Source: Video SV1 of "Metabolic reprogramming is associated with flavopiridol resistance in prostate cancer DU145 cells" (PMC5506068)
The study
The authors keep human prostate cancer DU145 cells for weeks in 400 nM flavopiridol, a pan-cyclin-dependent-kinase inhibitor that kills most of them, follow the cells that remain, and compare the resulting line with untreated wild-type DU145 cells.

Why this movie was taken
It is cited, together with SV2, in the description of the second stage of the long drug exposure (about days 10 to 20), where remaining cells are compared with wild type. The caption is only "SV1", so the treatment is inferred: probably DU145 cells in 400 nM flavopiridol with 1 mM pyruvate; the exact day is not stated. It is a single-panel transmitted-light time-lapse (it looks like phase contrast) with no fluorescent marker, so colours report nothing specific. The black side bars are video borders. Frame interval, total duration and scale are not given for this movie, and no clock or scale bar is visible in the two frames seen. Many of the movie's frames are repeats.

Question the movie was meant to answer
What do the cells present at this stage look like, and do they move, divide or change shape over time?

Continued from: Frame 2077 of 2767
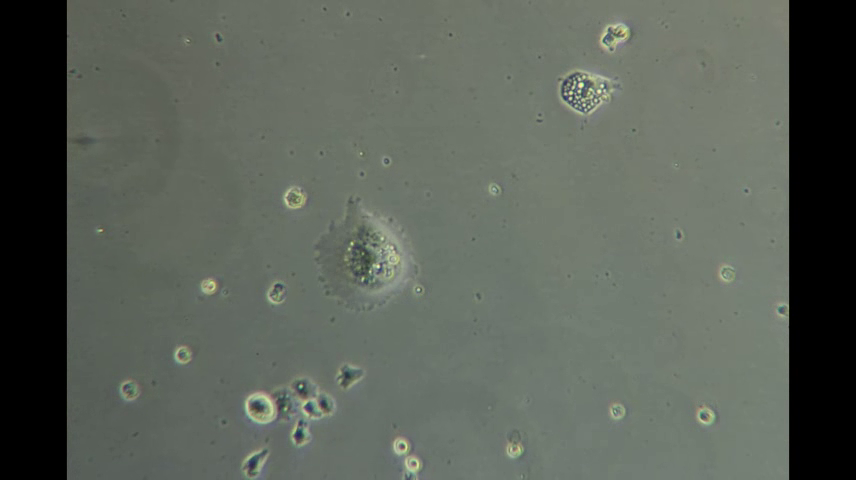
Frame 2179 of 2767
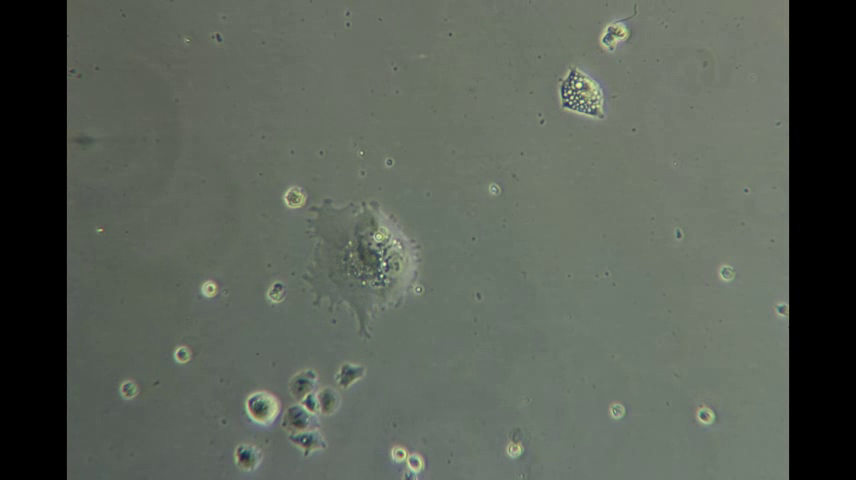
The giant is shifting from whole-cell contraction to local edge remodelling, and its lamella wins. One flank snaps inward midway into a bright concave edge between spikes, then refills, while lamella spreads broadly on the opposite side and a pointed process lengthens below. Actomyosin tension probably now overcomes adhesion only locally. The nuclear region lies off-centre by the end, so the cell is asymmetric, though it barely travels. A ring-like body shifts along the margin of its vesicle zone; it could be a large vacuole or something riding on the surface.

The small cells below flatten and gather into touching neighbours, hinting at epithelial contact. One between them rounds up brightly, then becomes a dark wedge without dividing; the spindle also rounds. Their number stays about the same, and their spreading argues against most being apoptotic fragments.

The vacuolated cell withdraws its ragged margin late, becoming a taut polygon. The ragged cluster above it abruptly shows a long thread, either a process or a strand of remnant. No division is visible.

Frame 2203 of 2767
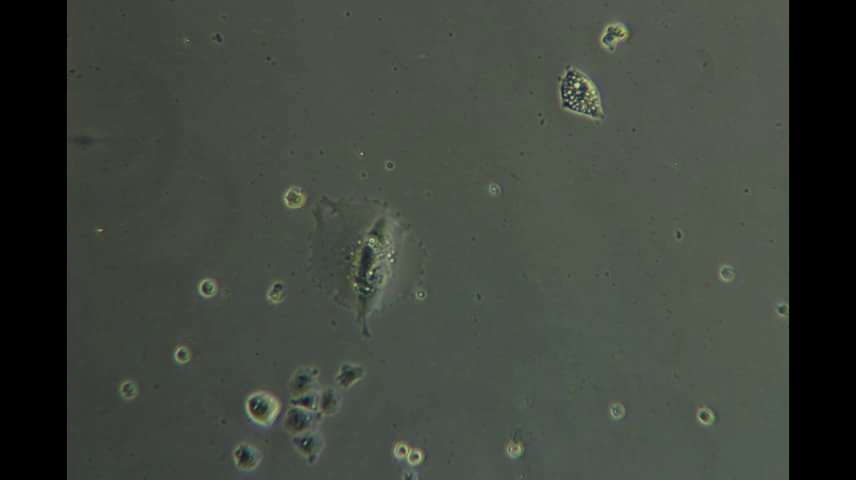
The giant now separates two behaviours it previously alternated between: its centre contracts while its rim stays spread. Step by step, the broad vesicle zone gathers into a narrow, dark ridge aligned with the lower process, while thin lamella still surrounds it and spreads further on the flank that had been thicker. Actomyosin tension along that axis is probably drawing the cell body together while peripheral adhesions hold, though flattening cytoplasm flowing outward could contribute. The ring-like body shifts inward with the vesicles, which fits either a vacuole or surface cargo carried by the contraction. The probable nuclei cannot be resolved in the ridge, and no furrow forms.

Below, the small cells stay in contact. The wedge between them widens against its neighbours, and the lowest cell swaps its side spikes for a downward point, so adhesion and protrusion remain active.

The ragged cluster's thread disappears almost at once, making a loose strand more likely than a stable process. The vacuolated cell stays taut and the scattered round cells remain inert. Nothing divides.

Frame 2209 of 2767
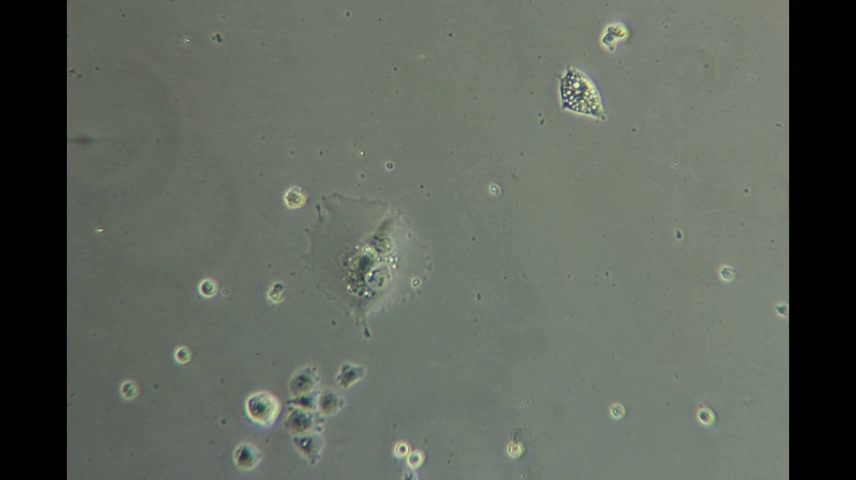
The giant's central contraction is already relaxing. Its dark ridge broadens into a looser vesicle zone within this short interval, while the peripheral lamella stays spread and advances slightly on the flank away from the small, isolated round cells. Actomyosin tension along the ridge has probably eased, letting the cytoplasm flatten again. The lower process keeps its tip in place while its base thins into the surrounding lamella, so that adhesion still holds. Rounded compartments reappear among the vesicles, consistent with the two probable nuclei having been obscured by the thickened ridge rather than lost, although large vacuoles could look similar.

A small round body at the lamella's edge moves inward as the edge passes beyond it, probably carried on the surface by rearward actin flow.

Below, the small cells keep their contacts. The lowest broadens a little, and the wedge stays pressed between its neighbours. The vacuolated cell and scattered round cells do not change appreciably, and nothing divides.

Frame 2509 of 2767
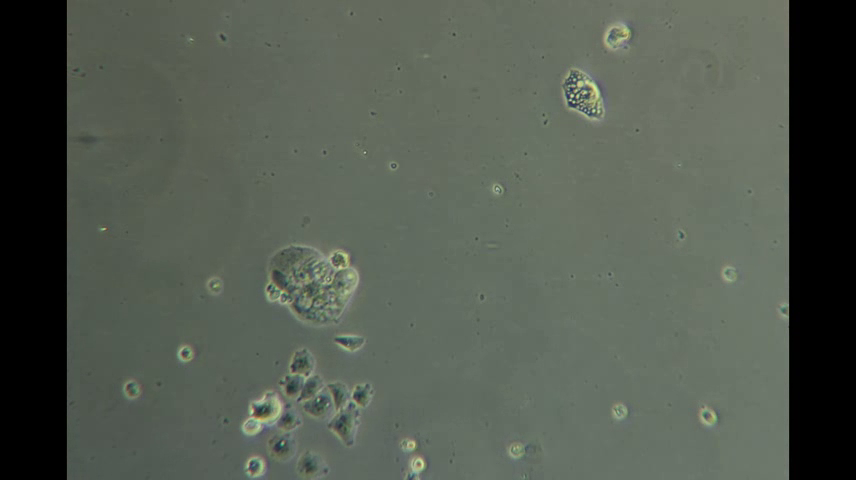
The small-cell cluster completes a second round of division: all six members divide once, giving twelve. Each narrows or contracts, becomes a bright doublet in place, and both halves usually flatten into touching neighbours. The first is a cell low in the cluster; after a pause the other five follow in quick succession, two of them almost together. Such complete, clustered cycling points to one related clone that has escaped the CDK block, by resistance or weaker exposure. A few daughters stay small and bright, one of them against the large bright cell, so not all readhere well.

The giant leaves its contraction–spreading cycle. It first crawls toward the cluster, drawing out forked processes that trail on the side it leaves, while two round compartments with dark inner spots come clearly into view, strengthening the case for two nuclei. Then, quickly, it loses all its lamella and becomes a bright-rimmed sphere, its compartments no longer distinct. It next flattens into a larger, granular, lobed body without a fringed edge. Mitotic rounding followed by failed division could explain this; so could detachment, blebbing and death, as I suspected for the first giant. No daughters separate. Small round bodies it crawled over now cling to its surface.

The angular cell wanders toward the giant and narrows into a sliver without dividing. The vacuolated cell only softens its corners.

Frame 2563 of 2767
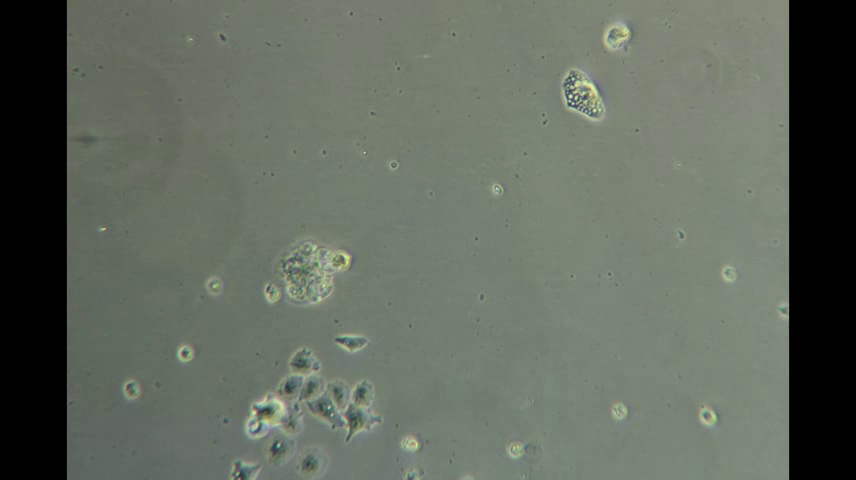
The giant is dying, and its plasma membrane probably ruptures. Its lobes first merge into a rounder outline, then a smooth, pale dome swells from one flank, becoming clearer and thinner-looking while the granular contents gather on the other side. Within the last short step the dome is gone, leaving a smaller, coarse granular remnant. Slow ballooning followed by sudden loss fits water entry through a failing membrane, then lysis, as in oncosis or secondary necrosis; the molecular route is not shown. This corrects my failed-division option: the rounding ended in death, although a lethal mitotic attempt remains possible. The small bodies it carried survive the collapse as separate objects, one left behind in place.

The small cells remain unaffected nearby. The cluster keeps its contacts, and its lowest outer member spreads spiky corners. A bright round cell below elongates, creeps away and becomes dark and angular, so it was alive. Their number stays roughly constant, with no division seen.

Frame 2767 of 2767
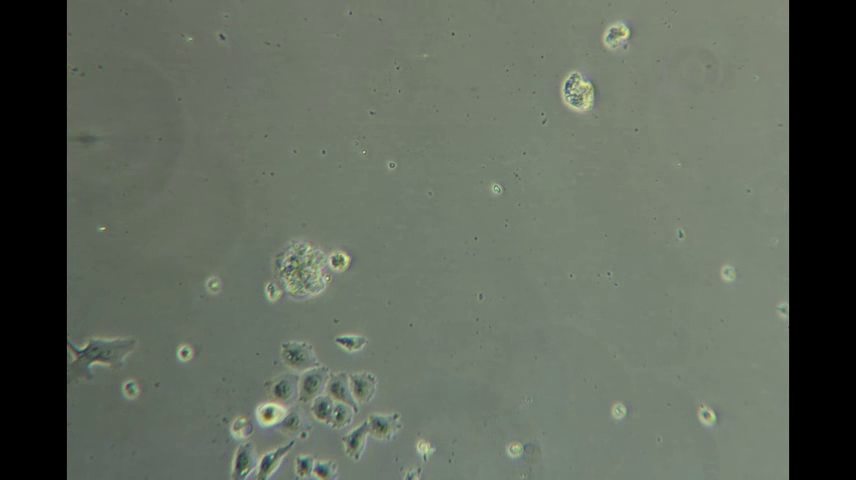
The clone enters a third round of division. At the cluster's outer edge, the spiky cell stretches, becomes a bright, touching doublet, then two dark, flat cells: mitotic rounding, cytokinesis and respreading. Its neighbour contracts almost at once and yields two cells that stay pressed together as they flatten. These two are sisters from the first division of the previous round and divide again about 365 frames later, nearly in step, as expected of cells with a regular cycle inherited from one mother. A cell below rounds late and is replaced by a close pair. Mitotic chromosomes are not resolved, but the repeated sequence leaves little doubt that these cells cycle, whether by resistance or weaker drug exposure. The large cell at the cluster's side, bright and partly spread before, draws into a bright sphere, perhaps entering mitosis or losing adhesion.

Larger cells fare differently. The giant's remnant stays inert, confirming its death. The vacuolated cell loses its corners, shrinks and becomes denser, suggesting decline. A broad, spiky cell crawls in beside the cluster, so some larger cells remain motile.

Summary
These are probably DU145 cells surviving flavopiridol, which blocks cell-cycle CDKs and CDK9-dependent transcription. No clock is shown, so times are frame numbers. The survivors are mixed: rare giants, some probably binucleate, among many small cells, both living and inert. Small cells divide from the start. The earliest daughters (1–81) round up and shrink; later ones (about 486–531 and 1021–1066) mostly stay alive, and two more divisions are probable near 1131–1186. The first giant polarises by 349, stalls by 607, respreads by 895, then collapses by about 926, probably dying. A second giant is linked by a taut tether to another, which crawls away, snaps back along the tether (1496–1501) and leaves the view.

In a new group of cells (from 1639), a third giant contracts by 1723, respreads by 1729 and repeats this until about 2209. It rounds up near 2381, then balloons and collapses by 2563, leaving an inert remnant. Meanwhile three small cells below it become six (about 1941–2041) and then twelve (2336–2486), and three more divisions follow by 2767.

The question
The movie answers most of this. Giants spread, contract, crawl and trail processes (1–349, 1099–1496, 1639–2209), while small cells round up, re-extend and migrate. Small cells clearly divide: again and again one rounds, becomes a bright doublet in place and respreads as two. In the final cluster all six cells divide once (2336–2486), and two sisters divide again about 365 frames after their birth. No giant visibly yields daughters, and two collapse. Chromosomes are not resolved. Without a timescale or confirmed treatment, the movie cannot give rates per hour or attribute these behaviours to the drug. SV2, whose treatment is not labelled in the movie but is probably the wild-type comparison, starts with many more cells and grows nearly confluent; it also contains at least one large spread cell, so giants are not proof of drug action.

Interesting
1. A long tether joins two apparently nucleated giants and carries tension: one end recoils at 861–895, the other at 1496–1501. It could be an unfinished cytokinetic bridge, a nanotube-like connection or a stretched contact. I am confident of the link and the tension, not of its type. Midbody, tubulin and membrane labels, dye transfer between ends and laser cutting would test this.

2. A giant repeatedly contracts and respreads, then balloons and collapses (1723–2563). This suggests contractility outpacing adhesion, then lytic death, perhaps after attempted mitosis. The cycles are clear; the death route is moderately likely. Myosin inhibition, a histone-H2B reporter, propidium iodide and a caspase sensor would separate these.

3. Division alone does not decide survival: the first daughters shrink, whereas the final cluster grows from three to twelve and beyond as a contacting, epithelial-like group while nearby single cells stay inert (1729–2767). It could be a clone that escaped CDK block, or descendants of a giant, though no budding was seen. In related work, DU145 cells under long flavopiridol exposure decline sharply, persist as slow-growing single cells for weeks, then recover growth [PMC6967410]. I am sure of growth, unsure of origin. Barcoding, FUCCI reporters and tracking from the first drug day would test this.

